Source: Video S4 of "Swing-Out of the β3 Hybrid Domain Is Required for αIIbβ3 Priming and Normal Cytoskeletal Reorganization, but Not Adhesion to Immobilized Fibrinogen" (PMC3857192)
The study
The authors engineer pairs of cysteines into human αIIbβ3, intended to form a disulfide bond that limits the outward swing of the β3 hybrid domain away from αIIb. They express normal or mutant receptors in HEK293 cells and test ligand binding, adhesion and cell shape.

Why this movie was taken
It is one of four live recordings (two of normal αIIbβ3 cells, two of mutant cells) comparing behaviour on immobilized fibrinogen. Here the HEK293 cells express mutant 321/358 (αIIbK321C/β3E358C). Live cells were added to a cover-glass chamber pre-coated with 20 µg/ml fibrinogen at room temperature. Imaging is differential interference contrast (grey, no fluorescent marker), 20X objective, DeltaVision microscope, one image every 2 min for 1 h (31 frames). Single panel; no printed clock or scale bar. The delay between adding cells and the first frame is not stated.

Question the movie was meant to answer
How do the shape and edges of cells carrying this mutant receptor behave over time on a fibrinogen-coated surface?

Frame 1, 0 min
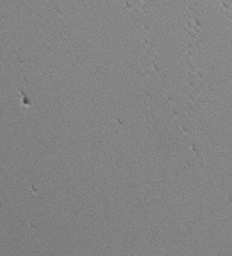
The system is a HEK293 cell meeting fibrinogen through αIIbβ3, the integrin platelets use to bind fibrinogen. In other work, the resting receptor is bent with a closed headpiece. When the headpiece opens, the β3 hybrid domain swings away from αIIb and the ligand site shifts to high affinity. Resting αIIbβ3 can nonetheless engage surface-bound fibrinogen, and bound, clustered receptors then signal through Src-family kinases, talin and kindlin to actin, driving protrusion and spreading. In mutant 321/358, the engineered disulfide should let the hybrid domain swing only so far. The movie therefore asks whether a receptor with restricted swing can still support attachment, and what kind of edge the cell then makes: quiet, ruffling, blebbing or steadily advancing. One caveat is that β3 could also pair with the cells' own αv, which lacks the partner cysteine.

At this moment adhesion has not visibly begun. The field holds no recognizable cell body or lamella, only flat fibrinogen-coated glass with shallow marks, some in oblique rows, and one small, high-contrast speck with a tail, all probably surface flaws or debris. The cells are probably still sinking above the focal plane, so this empty surface says nothing yet about the mutant's adhesiveness.

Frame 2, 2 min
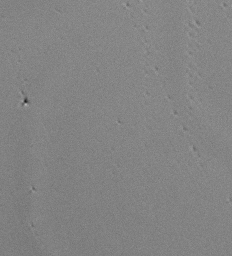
No cell has yet made visible contact with the fibrinogen, so mutant αIIbβ3 has still not been tested here. The marks and the tailed speck keep their positions and differ only in sharpness, as a slight focus change would produce. That they stay put supports reading them as features of the glass or stuck debris rather than cells, since a landing cell would bring a rounded body many times their size.

A faint, broad band of shading now lies along one side of the field, below the speck. It could be the blurred shadow of a cell drifting above the focal plane, but it has no edge and could equally be uneven illumination. Arrival probably depends for now on sedimentation, which needs no integrin, so two more empty minutes do not point to weak adhesion by the mutant.

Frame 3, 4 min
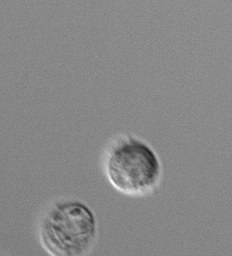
Two mutant cells are now in view, and neither has a broad, flat lamella on the fibrinogen, so any spreading through αIIbβ3 is at most beginning. The fully visible cell is compact and strongly contrasted; cortical tension probably still holds it near-spherical, as expected of a cell recently in suspension.

This round cell has an uneven, hazy fringe and one short spike, possibly a first filopodium or small ruffles probing the surface; however, defocus around a tall, round cell also produces a halo, so persistence or outward growth must decide. Its neighbour, cut off by the field edge, already looks different: its body is paler and granular, and a rounded compartment with a dense spot, probably the nucleus and nucleolus, shows through. It may be lower than the round cell, or it may have lost density through a leaky membrane; its shape alone cannot separate these.

The glass marks vanished just as the cells appeared, so the focus or field was probably changed. That weakens my sedimentation reading: these cells may already have been on the surface, and this frame gives neither their landing time nor proof of firm attachment.

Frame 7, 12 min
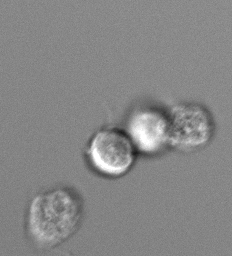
Mutant cells are still arriving and loosely seated, and they differ from one another. One joins beside the central cell by 6 min, and a second, round and tall enough to blur, settles between them by 10 min, then shifts against its neighbours by 12 min, as a weakly anchored cell would. The central cell and the one near the field edge each slide by about half a cell diameter between 4 and 12 min. The first newcomer stays still from 6 to 8 min while the edge cell moves about a fifth of a diameter, so stage drift does not explain the sliding.

The central cell has not spread. Its spikes appear at different sites and vanish within about one frame, and its fringe never becomes a lamella. Actin is probably probing the fibrinogen without enough engaged αIIbβ3 to stabilise protrusions against cortical tension; this fits restricted receptor opening but cannot prove it without the normal cells.

The two outer cells are pale and granular with their nuclei showing, and the one near the field edge is drawn to a point. Partial spreading is possible, but the newcomer looked this way on arrival and its interior barely changes between 6 and 8 min, so fragile or dying cells are an alternative. The focus changed after 8 min, so edge widths cannot be compared across it.

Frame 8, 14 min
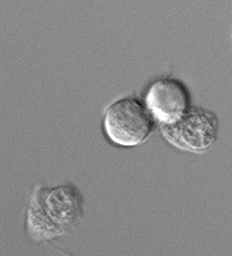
The mutant cells now fall into two kinds: compact, round and movable, or pale and low with an exposed nucleus. The two round cells have shifted together by most of a cell diameter, while the two outer cells move only about a tenth of a diameter. Such a joint move within one frame interval suggests passive displacement by flow or a disturbance rather than crawling, with cell-cell contacts perhaps keeping the pair together. The central cell therefore lacked firm anchorage, in line with its short-lived spikes. Each round cell still shows only slight fringes or spikes.

Both outer cells now show a rounded nucleus within thin, granular cytoplasm, and the one beside the pair reaches beneath or beside its round neighbour. Partial spreading could give this look, but so could a swollen, leaky cell that has lost dense cytoplasm; the sharper focus reveals more of the nucleus, and the footprint of the lower cell has not grown since 8 min, so the dying-cell reading stays open. If they are viable, restricted αIIbβ3 may still permit attachment, but endogenous αv integrins could contribute. The fine thread leading from the lower cell may be a retraction fibre or a glass mark.

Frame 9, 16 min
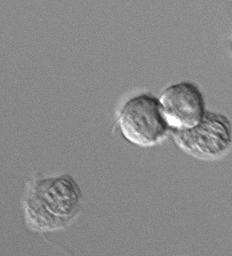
The mutant cells hold each other more firmly than the cluster holds the fibrinogen. The two round cells and the flattened cell beside them shift together by about a third of a cell diameter, while the lower cell moves only about 0.15 of a diameter in another direction, so stage drift cannot explain it. The flattened cell's low shape therefore does not ensure firm anchorage. Flow, or pulling by the flattened cell, could move the group. The round pair also presses along a broader contact.

The leftmost round cell now has a wider, hazy fringe on its free side and a curved spike, probably actin-driven probing; defocus could widen the fringe, so it is not yet a lamella.

The lower cell slides as a whole, its nucleus moving along with its margins, and the thread still leads from its trailing side. Its outline also looks rounder, which a focus change may exaggerate. The thread fits a retraction fibre marking a local attachment, so adhesion here is present but labile, and it need not involve active contraction; αIIbβ3 or endogenous αv integrins could be responsible.

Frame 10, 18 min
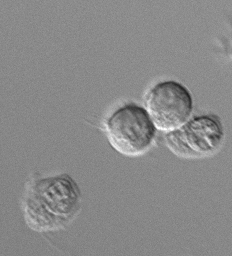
The cluster keeps sliding over the fibrinogen while the lower cell holds its place, so anchorage still differs between mutant cells. The round pair moves about a quarter of a cell diameter and the flattened cell somewhat less, perhaps slowed by its larger contact. A blurred object, possibly another cell, enters from the same side and travels a similar way, favouring flow over active pulling.

Contacts within the cluster are rearranging: the round cells regain rounder outlines and their broad contact narrows, so the tighter pressing at 16 min was transient. The upper cell also uncovers more of its flattened neighbour, exposing its nucleus.

The leftmost cell now extends two longer, thin spikes from the free side that bore the curved one, probably filopodia exploring fibrinogen, yet no broad lamella follows. The lower cell's outline barely changes, but its thread swings slightly with its cell end fixed, which fits a flexible retraction fibre better than a glass mark.

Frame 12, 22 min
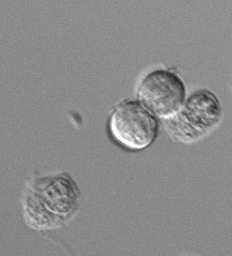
The cluster behaves as a loosely tethered raft. First it turns as a unit by about 25 degrees, with the flattened cell swinging through almost half a cell diameter. Then, by 22 min, the round pair shifts past that cell and presses closer together. The blurred object has left by the side it entered and a small particle is newly in view, so steady one-way flow, which I favoured at 18 min, is now less likely; local eddies or cell-cell pulling could turn the raft.

The leftmost cell's spikes shorten as its probing side turns, then disappear from view. Its edge contrast reverses while its neighbours' does not, so it has probably changed height, perhaps partly lifting off the fibrinogen. Its filopodia therefore secured no lasting hold. The upper cell keeps a small apical-side tuft without forming a lamella, and the flattened cell's thin extension toward the leftmost cell at 20 min is gone by 22 min.

The lower cell has stopped sliding and stays in place without spreading, its thread bending further like a flexible retraction fibre. Its nucleus and granules have kept almost the same pattern since 16 min, whereas the round cells' interiors change from frame to frame. Organelles stir less when ATP-driven work stops (PMC8508806), so this cell may be anchored but no longer viable.

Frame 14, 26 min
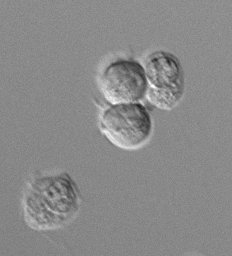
The raft of mutant cells turns through roughly 40 degrees, almost all of it after 24 min and nearly as a rigid body. The leftmost round cell barely shifts while its upper partner and the flattened cell swing around it, so cell-cell contacts still hold better than most attachments to fibrinogen. This cell regains ordinary edge contrast by 24 min, so any lift-off at 22 min was brief. Resettling onto fibrinogen may have given it a small adhesive pivot; an eddy could turn the raft about the same point without one.

The pivot cell again bears short spikes and a fringe on its free side, and the upper cell's tuft gives way to a thin spike that changes by 26 min. Actin probing thus continues without a sustained lamella. The flattened cell keeps its exposed nucleus but is still carried along, confirming weak anchorage.

The lower cell and its thread stay attached without visible spreading; αIIbβ3 and endogenous αv integrins remain indistinguishable as the cause.

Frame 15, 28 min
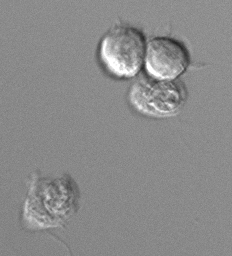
The raft of mutant cells breaks free of any fibrinogen attachment that might have pivoted it. It turns about 100 degrees, nearly as a rigid body and in the opposite sense to its previous turn, and its centre moves by more than half a cell diameter. The former pivot cell travels about one and a half diameters, so the small adhesive pivot I suggested at 26 min was short-lived or absent. The lower cell stays put, ruling out stage drift; the reversal makes local flow on a weakly tethered cluster the likeliest cause, with cell-cell contacts again outlasting attachment to fibrinogen.

The upper cell's spike, now longer or more clearly seen, turns almost as far as the raft and so roughly keeps its place on the cortex. The former pivot cell's tuft does not: it ends far short of where rigid turning would carry it, so it is probably newly made, or that cell rolled. Both are probably actin-based probes that have not secured the substrate.

The lower cell now shows straighter margins between pointed corners, and its thread curves more. Edge contrast changes across all the cells in the same interval, so a different focal level can account for this new outline, and it is not evidence of tension or spreading.

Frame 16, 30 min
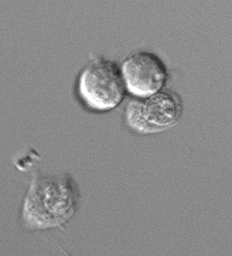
The raft of mutant cells keeps slipping over the fibrinogen, still held together better than it is held to the glass. It turns about 20 degrees, nearly as a rigid body, while the left round cell travels about 0.8 of a diameter, its round partner about 0.6 and the flattened cell only about a third. The flattened cell probably adds drag through its broader contact, though an eddy centred nearby would give the same gradient. A small two-lobed particle, newly beside the fixed lower cell, suggests that the medium is still moving.

The left cell keeps its tuft, but its partner's long spike is no longer visible; only a faint, curved projection remains nearby. This probe, too, secured no visible hold.

The lower cell remains anchored, with short spikes at its lower margin and a straighter thread. Its outline and the pattern of its nucleus and granules hardly differ from 28 min, which fits an inert, attached body better than an active edge. Attachment persists without lamellar advance.

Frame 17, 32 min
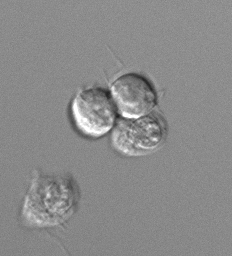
The raft of mutant cells slides again, now almost without turning. All three cells travel a similar distance, roughly 0.6 of a cell diameter, while the lower cell stays put. The flattened cell keeps pace, which weakens my 30 min suggestion that its broader contact adds drag. The raft also packs tighter as the gap between the left round and flattened cells closes.

The upper round cell now bears long, thin threads on its free side, the longest about two-thirds of a cell diameter, with a faint membrane fringe near their bases. Their outer ends lie beyond its 30 min position and they do not point straight back along its path, so filopodia seem likelier than retraction fibres, although a focus shift could have revealed existing ones. The small projection on its opposite side persists, but no broad lamella forms.

The lower cell keeps its marginal spikes and bent thread, while the neighbouring particle has gone, consistent with moving medium.

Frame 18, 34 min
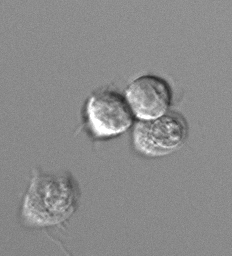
The raft of mutant cells keeps slipping, and its left round cell may now be dragging on a weak local hold. The round cells move about a third of a cell diameter and the flattened cell nearly half, so the gap that closed at 32 min partly reopens; the tighter packing was temporary. The lower cell stays in place.

The left cell becomes more angular, with a straighter lower margin. A thin spike trails from its rear side, ending near where its margin lay at 32 min. It could be a retraction fibre from a brief attachment pulling on the cortex, or a new filopodium; cell rotation could also produce the angular outline.

The upper cell's long threads are no longer visible. They have retracted, detached or turned out of focus, so they show no lasting anchorage and no lamella follows. The lower cell keeps its marginal spikes, and its thread kinks more sharply, as a slack fibre would, without advance of the cell edge.

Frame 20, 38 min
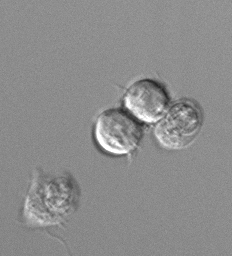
The raft of mutant cells slows, then swings as a loose unit, so these cells still hold each other better than they hold fibrinogen. It drifts by about a tenth of a cell diameter up to 36 min. Then the left round and flattened cells each move about half a diameter around the upper round cell, which barely shifts, a turn of roughly 25-30 degrees. The upper cell may have a small temporary hold, but an eddy centred on it would look the same, and the earlier pivot did not last.

The left cell is round again by 36 min and its trailing spike is gone, so any local hold I suggested at 34 min was brief. By 38 min it bears short spikes at its lower margin and the upper cell shows thin threads on its free side, probably renewed actin probing, still with no lamella. The flattened cell is less overlapped and becomes a more compact oval, not a spreading one.

The lower cell stays anchored, its corners and curved thread persisting without advance.

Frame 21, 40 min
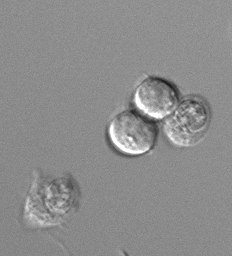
The raft of mutant cells slides again as a nearly intact group, so the upper round cell's possible hold at 38 min was also brief or never existed. That cell and the flattened one move together by about a fifth of a cell diameter. The left round cell moves about a third, narrowing its gap with the flattened cell. The contacts between cells therefore yield slightly but still outlast any grip on fibrinogen; weak flow remains the likeliest driver.

Probing remains transient. The left cell's spikes are reduced to a small tuft at its margin, and the upper cell's threads give way to a short peak with a faint fringe on its free side. Retraction, rotation or a small focus shift could each contribute, but neither cell builds a lamella.

The lower cell keeps its place, outline, marginal spikes and thread. Its spikes have stood at the same sites since 30 min and its interior is almost unchanged, unlike the round cells' short-lived probes, so it may be a non-viable cell stuck to the surface. Its attachment then says little about what the mutant αIIbβ3 can do.

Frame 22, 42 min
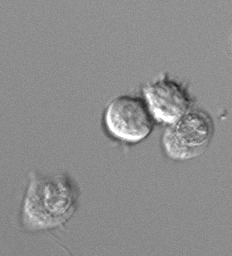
The upper round mutant cell abruptly remodels its surface. Its smooth cortex becomes folded, its outline angular, and many short spikes line its free edge. Its neighbours keep their usual edge contrast, so a focus change alone cannot explain this. Actin is probably driving ruffles and filopodia over much of the cortex, and αIIbβ3 engagement with fibrinogen could have triggered it, making this a possible step toward spreading. No lamella is visible yet, however. In other work, rounded cells keep excess surface in folds and bleb-like protrusions that can fold and unfold (PMC4807848), so the change may only be a rearrangement of stored membrane; early injury with cortical collapse could also look similar. Persistence or outward growth must decide.

The raft meanwhile turns by about 30 degrees with its contacts largely intact, so the remodelling has not clearly anchored it. A small particle newly beside the flattened cell fits moving medium. The left round cell stays smooth, with only a faint projection. The lower cell keeps its place, outline, spikes and thread.

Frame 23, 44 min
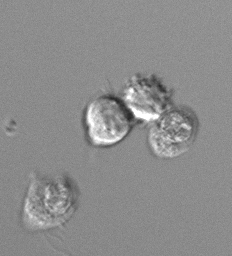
The upper mutant cell's remodelling persists but does not become spreading. Its free side is now crowded with short, knobby projections and its surface stays folded, so the change at 42 min was more than a passing spike. Yet its outline has not clearly enlarged and no flat margin appears. Actin ruffles and microspikes remain likely, though the blunter knobs could include small blebs, keeping cortical injury possible.

The left cell also loses its smooth, round outline, with a shallow dent and a blunt corner on its outer side, while thin threads stand near its top. Local cortical contraction or a weak hold could shape it, but its angular form at 34 min soon reversed.

Neither change anchors the raft: the round cells slide almost half a diameter and the flattened cell about a third, with little turning. A two-lobed particle newly in view fits moving medium. The lower cell holds its place and outline while its thread bends into a looser curve.

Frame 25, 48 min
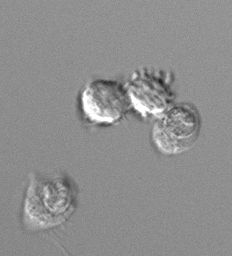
The two round mutant cells now share an active, folded cortex, yet neither converts it into spreading. The left cell first loses its dent and blunt corner, so any local hold suggested at 44 min was brief. By 48 min its surface roughens, with small knobs along its lower margin and short spikes near its partner. The upper cell's knobs lengthen into a row of blunt, finger-like projections over a ridged surface. Actin-rich folds and microspikes holding a rounded cell's spare membrane seem likeliest, but blebs or early injury remain possible. After six minutes without flattening, my 42 min idea that roughening leads to spreading looks weaker.

The raft bends rather than turning rigidly: the left cell swings about half a diameter, faster after 46 min, while the other two shift only slightly. Its contact with the upper cell acts like a hinge, from flow or cell-cell pulling.

The flattened cell stays smooth-edged and compact. The lower cell remains in place, its outline and interior unchanged, though its thread straightens.

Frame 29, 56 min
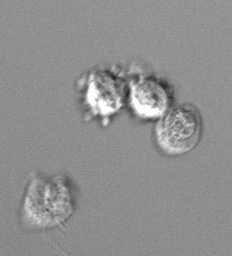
The round mutant cells pass from folding to blunt, bleb-like protrusion and contraction, not spreading. The left cell quickly becomes ridged and spiky by 50 min, briefly looking broader, but no flat margin follows. By 54-56 min it is narrower, with bulbous knobs. The upper cell loses its ridges and fingers and rounds into a smaller, smoother body, with blurred, rounded protrusions near its partner.

Actomyosin contraction may have driven membrane off the cortex, as in ordinary blebbing of poorly anchored cells, or the spare membrane of a round cell may have gathered into fewer, larger folds. Early apoptosis could look similar, since dying cells in other work also contract, form spines and bleb (PMC12384366). A focus shift may exaggerate the rounding and blur. These protrusions therefore cannot be read simply as αIIbβ3 signalling, nor as proof of injury.

The raft shifts only slightly, perhaps in quieter medium. Its flattened cell remains smooth and probe-free, with an exposed nucleus and an interior that changes little between frames, as a swollen, leaky cell would look.

The lower cell keeps its place and spikes, while its nuclear outline fades, probably with focus.

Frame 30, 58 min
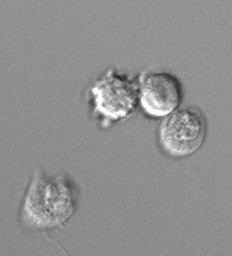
The upper mutant cell has lost nearly all its surface folds and becomes a smooth, taut sphere, while its left partner remains ridged and knobby. Only one small projection remains near their contact. The sphere is larger than the contracted body at 56 min but about the size this cell had at 40 min, before it roughened. The cortex has therefore probably taken its folds and blebs back in and re-rounded under tension; nothing requires swelling, and the strong edge contrast argues against lysis. Its 16 minutes of surface activity were reversible and ended without a lamella, further weakening roughening as a route to spreading here.

The left cell is broader again, so the contraction I reported at 56 min was brief or exaggerated by focus, which is sharper now. The round pair slides about a quarter of a cell diameter and the flattened cell less; the contacts bend but hold, and the quiet spell has ended.

The lower cell keeps its place, with a wavy, slack thread. Its upper corner looks more pointed, but its interior and marginal spikes are unchanged, so a small focus difference is more likely than new tension or advance.

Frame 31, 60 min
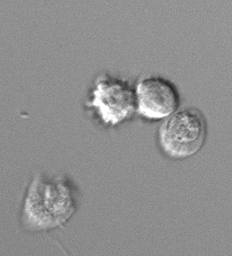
The mutant cells end the hour attached or tethered but still not visibly spreading on fibrinogen. The upper round cell stays smooth but flattens where it faces its left partner, and the small projection near that contact is no longer distinct. Cell-cell adhesion has probably pulled the two cortices together, or the cell has simply been pressed there as it shifted about a seventh of a diameter. It has not enlarged further, again against swelling.

The left cell remains rough and turns over its protrusions: the knob at its lower margin disappears while short projections stand on its outer side. Blebs or actin-rich folds could both do this, and neither leads to a lamella. The flattened cell barely moves, and a new particle suggests the medium is still moving.

The lower cell keeps its place to the end while its thread fades near the body. Since 30 min its marginal spikes have kept their sites and its interior has barely changed, so it is probably an inert, perhaps dead, cell stuck to the surface. Its hold cannot be credited to mutant αIIbβ3. The evidence that bears on restricted receptor opening is the two active round cells, which kept probing and reshaping for most of an hour without ever spreading; only the normal-cell recordings can say how unusual that is.

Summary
ΑIIbβ3 lets a cell grip immobilized fibrinogen. In other work, headpiece opening with hybrid-domain swing raises affinity (PMC4557944), and clustered receptors signal to actin to drive spreading. Mutant 321/358 is designed to limit that swing. The field held no cells at 0-2 min, two at 4 min and four by 10-12 min. The lower cell slid by more than half a diameter between 4 and 16 min, then held its place to 60 min with a flexible thread, probably a retraction fibre; its nucleus, granules and marginal spikes hardly changed, so it was probably inert. The other three formed a raft that slid and turned repeatedly from 16 min (about 40 degrees one way at 24-26 min, then about 100 degrees back by 28 min), so their mutual contacts outlasted any grip on fibrinogen; weak flow was probably the driver. The raft's round cells made brief spikes and threads. The upper one became folded and knobby at 42 min and smooth again by 58 min, at about its original size; the left roughened from 48 min and stayed rough. The flattened cell became a smooth oval. No cell built a sustained lamella.

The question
The movie answers it partly. On fibrinogen, the two active mutant cells stay round for as long as they are in view, with edges that form transient spikes, fringes and later knobs or blebs, but no steadily advancing lamella (16, 30, 42 and 60 min). In the study's recordings of normal αIIbβ3 cells, by contrast, many round cells become angular, flattened and ruffled by about 14-24 min and go on reshaping; the second mutant recording again shows only round cells, several of them knobby, and no spreading. This supports a spreading defect in cells carrying the mutant receptor. It does not by itself show that restricted hybrid-domain swing is the cause: there are few cells, landing times are unknown, focus changes, and no marker reports αIIbβ3. The lower cell is weak evidence for integrin-based attachment, because it is probably not viable and endogenous αv integrins or passive sticking could hold it.

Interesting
1. Two round cells roughened at different times, and one became smooth again (42-60 min). A cell in the second mutant recording did the same within about six minutes, so the change is repeatable and reversible. It could be folding and unfolding of the spare membrane that rounded cells store (PMC4807848), actin ruffling, blebbing or mild injury. I am sure of the change, not its cause. Imaging F-actin and membrane with a viability dye, with or without blebbistatin, would separate these.

2. The cells that kept probing never held on, while the one that held on showed almost no internal motion. The first part fits a receptor that cannot strengthen adhesion after contact; the second may be a dead cell stuck to the glass. Sorting by surface αIIbβ3 with a viability dye, blocking αIIbβ3 or αv separately, reducing the disulfide with DTT (in normal cells too, since DTT can itself activate αIIbβ3) and applying controlled flow would test this.

3. The raft's flattened cell was smooth, with an exposed nucleus, a slowly changing interior and almost no probes, yet was carried along. It is more likely swollen or leaky than spread; a similar granular, unspread cell sits among the spreading cells of one normal recording, so this state need not come from the mutation. I hold this with moderate confidence. Propidium iodide, interference reflection imaging of its contact and cell height measurements would decide.

